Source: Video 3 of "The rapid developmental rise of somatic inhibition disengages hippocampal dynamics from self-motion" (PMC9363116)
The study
The authors use two-photon calcium imaging through a cranial window in non-anaesthetised mouse pups, aged 5 to 12 days, to follow activity in the CA1 region of the hippocampus and how it relates to the pup's own spontaneous movements.

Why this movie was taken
It is the third of three examples from 5-day-old (P5) pups, each centred on the onset of a twitch, a brief spontaneous movement during rest. Neurons express the calcium sensor GCaMP6s from a virus injected at birth (greyscale, brighter when calcium rises). Single panel; imaging fields were chosen in the pyramidal cell layer. A letter T in the upper-left corner marks the twitch. Imaging was at about 9 Hz over a field of about 400 x 400 µm (2 µm per pixel); the movie is sped up 2x. No clock or scale bar is visible in the two frames checked. The pup's exact genotype is not stated for this movie, and some file frames are repeats.

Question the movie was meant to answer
Does calcium activity in CA1 neurons change around a twitch, and if so how, when and in which cells?

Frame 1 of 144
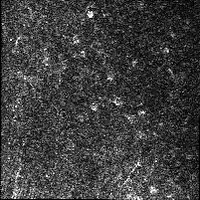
The CA1 network is quiet at this moment: about a dozen cell bodies stand out from a dim sheet of neurons, and no population event is under way. The field lies in the pyramidal layer, where densely packed glutamatergic pyramidal cells are contacted by GABAergic interneurons. When a neuron fires, calcium enters through voltage-gated channels and GCaMP6s brightens within a few hundred milliseconds, then fades over a second or more, so the signal reports recent spiking but not individual spikes.

At P5, CA1 is known from other work to be active mostly in intermittent synchronous bursts. Many of these follow twitches, probably because sensory feedback from the moving limb reaches the hippocampus through cortex, including entorhinal cortex. GABA can still depolarise immature neurons at about this age. The movie asks whether a twitch recruits these cells, which ones, and after what delay.

No T is shown, so this is rest before the marked twitch. The brighter somata are scattered singly; one frame cannot separate recent firing from strong sensor expression or high resting calcium. Thin, partly beaded neurites also hold detectable GCaMP, though whether they are dendrites or axons is unclear. Most neurons are probably present but near baseline, too dim to resolve above the noise.

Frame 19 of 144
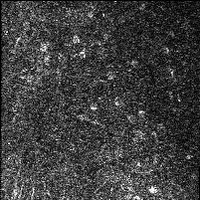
CA1 remains in its resting state, with individual neurons changing calcium separately and no synchronous burst; no T has appeared. The brightest soma near the top edge loses about half its signal over this interval, roughly 1.1 s of real time because nearly every file frame is shown twice. That steady fall is the pace expected as calcium is cleared and GCaMP6s releases it after a brief bout of firing, so this cell had probably spiked before the clip began rather than simply expressing more sensor.

Meanwhile, a neuron below it brightens into a clear ring, since the sensor is largely excluded from the nucleus. Within about 0.1 to 0.2 s a soma to its left jumps from near background to one of the brightest cells in the upper field, the clearest onset of firing here. An elongated process near the central cells also brightens partway through and stays visible. These separate onsets suggest sparse, uncoordinated firing.

The long neurite lower in the field fades. The cells around it hold their places and brightness, including the soma at the bottom, so falling calcium in that neurite is a likelier cause than drift. The steady bottom soma fits high baseline signal or sustained firing.

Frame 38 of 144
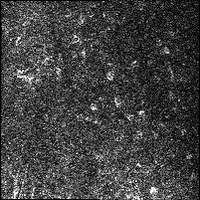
CA1 is still at rest, with local, uncoordinated activity, no population burst and no T. The main change is in a branched structure at the left edge, which is faint and patchy at first, brightens abruptly midway through the interval, within about 0.2 s, and then stays bright. Its short diverging branches suggest proximal dendrites or a neuron lying partly in the focal plane. Calcium entry during local firing or synaptic input could light them up together, but its cell type cannot be told from shape alone.

The soma just above it, which had fired late in the previous interval, fades to near background over about a second. That is the expected decline of GCaMP6s after a short bout of spikes. Surrounding cells keep their place and brightness, so one cell falling silent while a neighbour becomes active is a better reading than a focal shift.

Near the centre, another soma becomes a slightly brighter ring late on, while most other bright somata hold steady. The elongated process noted earlier changes too little against the image noise to be read as active or silent.

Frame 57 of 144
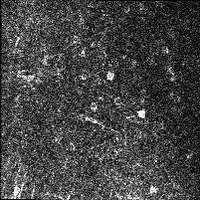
A few CA1 neurons fire in turn while most of the network stays near baseline, so this is still sparse activity at rest, with no T and no population burst. The soma above the centre brightens abruptly first, more than doubling within a single image, and stays bright, its dark nucleus still visible. Within about 0.3 s two small ring-shaped somata appear close together in the lower left of the centre. About half a second after the first cell, a soma to its lower right goes from faint to the brightest in the field. A soma left of the first cell and a process at the right also strengthen.

Such fast rises with sustained signal fit brief bursts of spikes in each cell, while steady neighbours argue against a focal shift. The delays are too long for tightly synchronous recruitment, but they could be a loose local sequence; the movie cannot show whether the cells are linked.

The elongated process brightens just after the lower right soma and now stays sharp along its length, making a real calcium rise likely. It could be a dendrite or axon of an active cell, but no connection to either soma is visible.

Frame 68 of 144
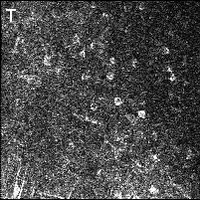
The twitch begins partway through this interval, with the T up from frame 62, and within about 0.2 to 0.4 s CA1 starts to shift from isolated firing to a shared rise. By the end the whole-field signal is about 8% above its pre-twitch level and roughly a third of the field has risen clearly, with the lower field leading. Fine neurites and many dim cells probably both contribute.

Single cells mark the transition. The soma directly above the earlier-firing cell first brightens one or two images before the T, then doubles just after it, so its firing began slightly before the scored movement. A soma in the lower right lights up with the T and stays bright. The ring between the two recently active cells strengthens over the next half second.

This timing fits sensory feedback from the moving limb: in anaesthetised rat pups of this age, stimulating the body surface or limbs evoked CA1 bursts after about 190 ms (PMC10217913). A movement-related signal arising inside the brain would also fit, particularly for the cell that led, and the pathway is not visible.

The two cells active before the T are not joining in: both dim gradually, consistent with calcium clearance after their earlier bouts.

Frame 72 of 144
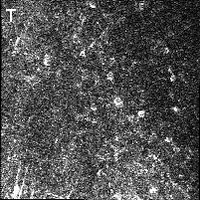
During the twitch, CA1 enters a synchronous rise. In about 0.2 s the whole-field signal climbs from about 8% to 19% above its pre-twitch level, and about 70% of the field, rather than a third, is now clearly raised. A change that grows image by image across the whole field is what GCaMP6s would report if many neurons and their neurites began spiking together under a shared drive, probably sensory feedback from the movement.

Individual recruits stand out. A compact soma at the right brightens to about twice its level, and another in the lower right below it goes from invisible to bright within one image. A cell left of the earlier-firing neuron also appears. In the upper field a thin branched process lights up, as expected if calcium enters a neuron's dendrites.

The ring between the two earlier-active cells stays bright. In contrast, the soma that had appeared above the earlier-firing cell fades by about a third, and the lower right cell continues to dim. Both fit calcium clearance after bouts that began before or at the T. The long-established cells keep their places and brightness, so tissue movement is not the main source of the change.

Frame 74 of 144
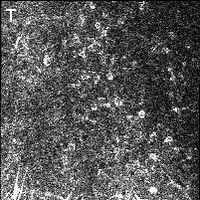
The CA1 population response is building quickly. In one new image, about 0.1 s, faint cell bodies emerge at many sites at once: a small ring near the top, the soma of the branched cell beside it, patches left of the earlier-firing cell, and others in the lower right. Diffuse signal also rises over the whole field, including the upper left, probably from active neurites, and the field now stands about 26% above its pre-twitch level with some 80% of it raised. A near-simultaneous rise across separate cells fits shared excitatory drive bringing many neurons to fire together. Most are still dim, as expected early in a GCaMP6s rise.

The process of the branched cell sharpens as its soma brightens, so calcium probably fills one neuron's soma and dendrite together.

The left soma and the lower right cell that fired before the twitch stay in place. The ring between the two earlier-active cells looks broken and dimmer, but a single noisy image cannot separate that from the fading of its own brief response against a brightening surround.

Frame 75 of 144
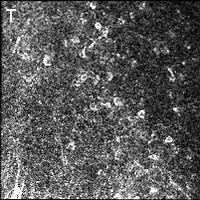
The CA1 response to the twitch is strengthening across the field. One image later, about 0.1 s, the overall signal is about 30% above its pre-twitch level and some 85% of the field is raised. Many of the faint cell bodies from the previous image persist and become distinct. The small ring near the top brightens and two more somata begin to appear to its right, the patches left of the earlier-firing cell resolve into small rings, the recruited neuron in the lower right shows a full ring, and a soma in the lower middle is climbing. Calcium rising together in so many separate cells fits spiking driven by shared input, with GCaMP6s signal lagging behind it. This is a synchronous population event, although individual cells join at slightly different times and differ in strength.

Thin processes in the upper field and at right stand out along their length, as active neurites should. This image is also smoother than those before it, so some of the gain in clarity may come from reduced noise, perhaps through small movement being corrected or blurred; it does not explain a rise in brightness. The earlier-active cells remain at their usual positions.

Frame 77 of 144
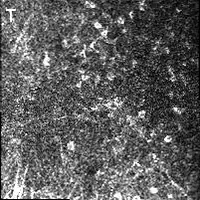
The CA1 population response keeps climbing, to about 36% above the pre-twitch level with nearly nine tenths of the field raised. The small soma near the top and its two neighbours brighten further, the branched upper cell and the soma in the lower middle gain strongly, and the recruited neuron in the lower right reaches its peak. Continued growth in so many cells over the half second since the rise became obvious fits GCaMP6s integrating a burst of spikes shared across the network.

Several rings look more filled than before. Bright cytoplasm above and below the nucleus can fill in a strongly active cell, and this image is again unusually smooth, so ring filling is weak evidence of a new focal depth. The compact soma at right and the cells left of the earlier-firing neuron persist, as expected of cells that have fired.

Signal in the lower field is also stronger, with straight processes at both lower corners. Active neurites sharing the same drive probably explain this, since it rises together with the rest of the field. The two cells that fired before the twitch do not brighten again, so the event adds new cells rather than simply amplifying those already active.

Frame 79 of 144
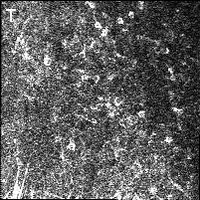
The CA1 population response is levelling off near its maximum, about 38% above the pre-twitch signal, with about nine tenths of the field still raised. A plateau is expected when most recruited cells have fired and GCaMP6s has had about a second to follow. The small somata near the top stay bright and the one furthest to the right is still gaining, while the lower right recruit begins to fall from its peak. Different neurons are therefore already at different stages of rise and decay.

The left soma stays at roughly twice its resting level with its nucleus discernible. It is a separate cell from the branched structure at the left edge that lit up before the twitch; that structure has dimmed, as expected for calcium clearing from its earlier activity. Beneath the ring between the two earlier-active cells, faint somata and fine processes crowd together, probably neighbours and neurites taking part in the event.

Rings opening or closing between one image and the next are too close to the noise to report either firing or depth. The established cells have not moved, so the brightness of the field is best read as calcium.

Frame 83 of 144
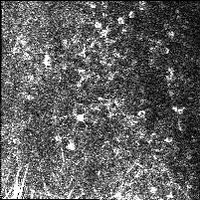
The marked twitch has ended, since the T is gone by frame 81, just as the CA1 population response reaches its maximum, about 40% above the pre-twitch level with more than nine tenths of the field raised. The movement therefore lasts about a second, and calcium is still at its peak when it stops, as expected because GCaMP6s outlasts the spikes.

The most striking arrival is a multipolar cell left of centre, which more than doubles within one image and shows its soma and several radiating processes together. It had been weakly visible at the same place before the twitch, and its neighbours stay where they were, so an abrupt burst of spikes filling soma and dendrites is the likeliest cause. It joins about a second after the T appeared, later than the small somata near the top. Its shape would suit an interneuron, though an immature pyramidal cell or a glial cell is possible.

The small somata near the top hold their signal, another at upper right persists beside them, and the soma in the lower middle and its smaller neighbour stay bright. The cells left of the earlier-firing neuron also keep their signal. Recruitment is thus broad but staggered from cell to cell.

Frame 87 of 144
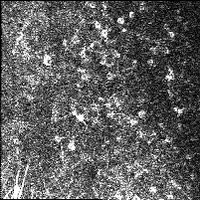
CA1 holds its population response just after the twitch, still about 38% above the pre-twitch level, and further cells are joining. The upper centre becomes more crowded with ring-shaped somata, a cell beside the earlier-active lower right neuron brightens by about half, and a structure at the far upper left starts to rise. Staggered brightening after the movement fits delayed sensory feedback or excitation passing between neurons, reported by GCaMP6s with a lag.

The first recruits are near their plateau: the small somata near the top remain strong and still show their nuclei, and the multipolar cell and the soma in the lower middle keep the brightness they reached during the twitch. The recruit at the far lower right is already well below its peak. This mixture of rising, steady and falling cells is what a synchronous event should look like when neurons fire bursts of different timing and length.

The multipolar cell looks more elongated here, but in a single noisy image its outline does not settle its type. The branched cell in the upper centre gains signal slightly, so it remains active even where nearby rings make it harder to trace.

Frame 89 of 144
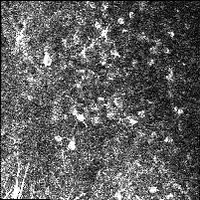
CA1 remains close to the peak of its population response and is still recruiting. In one image, about 0.1 s, a soma in the upper centre more than doubles, and the structure at the far upper left brightens by about half. These are late recruits, switching on more than a second after the T first appeared, so their drive may be longer-lasting feedback or input from neighbours that fired first.

The branched upper cell stands out again, with a bright soma joined to a process running down and to the left, and its signal is as high as at any time so far. The small ring-shaped somata around it are individually close to the noise and cannot be followed from one image to the next, so their apparent loss is not evidence that the response has collapsed: the field as a whole has hardly changed.

The multipolar cell stays bright and shows thin processes at both ends; its type remains open. The left soma strengthens further, and the soma in the lower middle holds. The small somata near the top persist. The earlier recruits thus keep their calcium while new ones are added.

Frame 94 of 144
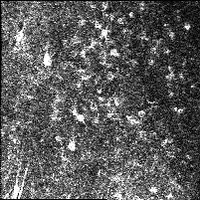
CA1 begins to decline from its population peak, falling from about 38% to 33% above the pre-twitch level, while a last set of cells switches on. A soma at the far upper right goes from near background to bright in one image and stays bright. The upper-centre soma gains further. A soma just below the lower right cell that had fired before the twitch and a small ring near the centre rise by the end. Sharp onsets followed by sustained signal fit late bursts of spikes, roughly 1.5 s after the T first appeared.

The multipolar cell, whose processes stay visible at both ends, and the larger soma below it remain bright, fitting sustained firing or slow calcium clearance. The left soma keeps rising and is now about two and a half times its resting level, with a tapered upper end.

Other recruits are past their peak. The small somata near the top have started to fall, and the smaller soma beside the large lower one loses a little signal. The shared response is thus ending through calcium clearance in cells that fired early, while a few late responders keep part of the field bright.

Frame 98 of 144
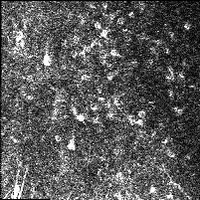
The CA1 population response declines further, to about 29% above the pre-twitch level, as calcium clears from the early recruits. The multipolar cell and the larger soma below it have not begun to fall, fitting a longer burst of spikes or slow clearance in these two cells. That larger soma tapers into a short upward process, which would suit a pyramidal cell, though shape alone cannot settle it.

The upper-centre soma stays at its raised level, with a short process visible, so it remains a good late recruit. The far upper right soma dims slightly after its sharp onset. The smaller soma beside the large one holds about the same signal.

The soma just below the lower right cell that had fired before the twitch nearly doubles and now outshines it, the clearest late onset here. A compact soma in the far lower right also appears. A long thin process below it remains visible, having been raised since the twitch. These few late cells make the response uneven: most of the field is losing calcium while isolated neurons are still gaining it.

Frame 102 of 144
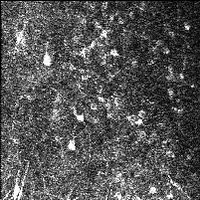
The CA1 population response is now fading clearly, from about 29% to 24% above the pre-twitch level. The small somata near the top, among the early recruits, lose about a third of their signal in less than a quarter of a second. Their gradual, parallel loss fits calcium clearing after a brief burst of firing. The smaller soma beside the large lower one fades in the same way.

The left soma, the multipolar cell, the larger soma below it and the upper-centre soma do not fade, fitting longer firing or slower clearance in these cells. The left soma shows a thin process rising from its tapered end. Apical dendrites usually run across this layer in depth, so an in-plane process could be another neurite unless the plane is oblique, and cell type stays open.

The soma just below the earlier-active lower right cell remains bright, supporting its late firing. The network is therefore returning to rest cell by cell, at different times, with no second wave of recruitment.

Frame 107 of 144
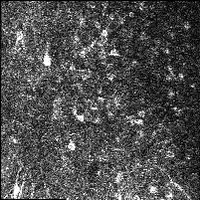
CA1 continues back toward its sparse resting state, with the field falling from about 24% to 15% above the pre-twitch level in about a third of a second. The decline is shared across the field, so it mainly reflects GCaMP6s releasing calcium from the many cells and neurites that took part. The far upper right soma, a late responder, loses about a quarter of its signal by the end, as expected once its burst is over.

The small somata near the top are still discernible at about half their peak; their signal hardly changes here, and small differences between images lie within the noise. The left soma, the multipolar cell, the larger soma below them and the upper-centre soma remain bright, so the slowest cells are now conspicuous because the rest has dimmed. The soma just below the earlier-active lower right cell also stays bright, although its outline looks curved, and it remains a credible late responder. The process of the branched upper cell stays in place and bright. No new group of neurons is recruited.

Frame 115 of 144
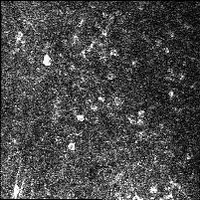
CA1 settles further toward its sparse resting state, from about 15% to 7% above the pre-twitch level, with no new coordinated recruitment. The far upper right soma falls toward background, which fits calcium clearing from a late responder. The small rings near the top fade as well, and the long process at the lower right weakens. Field, somata and neurites are thus losing calcium together.

The left soma and the multipolar cell stay bright, and the larger soma below the multipolar cell shows a ring around its nucleus. These cells hold their signal longest, by continued firing or slower clearance. The upper-centre soma has begun to decline.

Two local events appear against this background. A compact soma at mid-right brightens by more than half late on and holds over the last images, probably one neuron firing on its own, as cells did before the twitch. A thin neurite between the multipolar cell and the larger soma also lights up and stays visible. Isolated activity resuming while the shared signal fades suggests the network is returning to its earlier cell-by-cell mode.

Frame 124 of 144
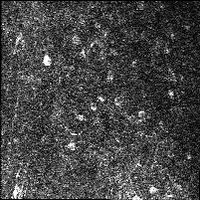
CA1 is back to sparse, low-level activity after the twitch. The field signal falls to within about 1 to 2% of its pre-twitch level, about 2.5 s after its peak, with no T and no new group of neurons recruited. The upper-centre soma loses about half its signal and the multipolar cell about a quarter, while the larger soma below it starts to fade. All three were late to peak, so their later decline fits calcium clearing after longer or delayed bouts of firing.

The larger soma seems to fill and reopen around its nucleus, but these changes are within single-image noise and say nothing firm about depth. The thin neurite between these two cells stays bright throughout, so its recent activity has lasted.

The left soma remains at its maximum, nearly three times its resting level, and now stands alone as the strongest responder still active. The mid-right soma also holds, consistent with its recent separate firing.

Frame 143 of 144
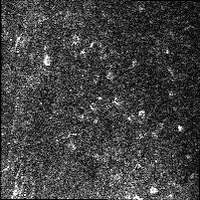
CA1 ends the clip in sparse, cell-by-cell activity, with one neuron probably firing alone at the far right, below the mid-right soma. That cell is near background at first, becomes the sharpest in the field within about 0.2 s late on, and stays bright to the end. A fast rise that holds while its neighbours stay in place fits a short bout of spikes.

The mid-right soma falls back early, within about a second of its own rise, as expected after brief firing. The multipolar cell and the larger soma below it fall towards their pre-twitch levels, completing their slow decline. The left soma has weakened only slightly and is still more than twice as bright as before the twitch.

Overall, the clip shows a synchronous rise of calcium across CA1 that starts within a few tenths of a second of the twitch, peaks after about a second and decays over the next two to three seconds. Cells that were visible before the twitch are visible again in the same places, so the extra cells were active rather than brought into focus. One twitch cannot prove that the movement caused the burst; repeated twitches are needed.

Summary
In neonatal CA1, spikes admit calcium that brightens GCaMP6s for a second or more. The file holds 77 distinct images, so at about 9 Hz it covers roughly 8.5 s. Before the twitch (frames 1 to 61, about 3.7 s) neurons fired sparsely: one soma faded from frame 1, another fired at frame 17, a branched structure lit up at frame 32, and a few cells fired in sequence at frames 42 to 49. The T is up from frame 62 to 80, about 1.1 s. From frames 66 to 68 calcium rose across the whole field, reaching half its peak by frames 72 to 74 and a maximum 40% above the pre-twitch level at frames 81 to 83, with over nine tenths of the field raised. It then decayed to half by about frame 104 and to baseline by about frame 126. Isolated firing resumed, at mid-right (frame 113) and far right (frame 134).

The tissue did not shift measurably, and cells bright at rest kept their place and brightness throughout. Only frames 75 and 77 are smoothed. Movement therefore does not explain the extra cells, although a small depth change cannot be fully excluded.

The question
Yes, in this example. Calcium rises synchronously across CA1 around the twitch, in many somata and in diffuse, probably neurite, signal. The field-wide rise begins about 0.2 to 0.4 s after the T, peaks at about 1.1 s and lasts about 3 s more. About three times as many sites brighten in the 1.2 s from the T as in the 1.3 s before it. Recruitment is staggered: a lower right soma at frame 72, small somata near the top at 74 to 79, a multipolar cell at 81, and others at 89 to 98. The two cells that fired most strongly just before the twitch did not join. Cell types are unknown.

The other P5 examples examined (videos 1 and 2) show the same measure rising by about 100% and 50% after the T. Two P12 examples with larger, complex movements (videos 4 and 5) show a rise of 8% or none, followed by a fall, so body movement alone does not produce this signal. Sensory feedback through entorhinal cortex is a plausible drive: in anaesthetised rat pups, body stimulation evoked CA1 bursts after about 190 ms (PMC10217913). The movie does not show the pathway, and one twitch cannot separate response from coincidence.

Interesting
1. The left soma starts to rise with the event (about frame 68), takes more than a second longer than the field to reach nearly three times its resting level, and is still over twice that level at frame 143. Prolonged firing or slow calcium clearance could explain this. Sure the rise is real, unsure of the cause; test with cell-attached recording during imaging.

2. Cells join over about 1.5 s, although the field rises as one. The late ones, such as the far upper right soma (frame 90) and the soma below the earlier-active lower right cell (frame 94), may be driven by recruited neighbours or by continuing feedback. Moderately sure of the order; test whether it repeats over many twitches, and whether silencing entorhinal input removes early and late cells alike.

3. The diffuse signal rises by about 40% in every part of the field, slightly earlier at the lower right than at the upper right. Incoming axons, local dendrites or out-of-focus somata could supply it. Sure of the rise, unsure of its source; test with axon-targeted GCaMP in entorhinal inputs and with soma-targeted GCaMP in CA1.

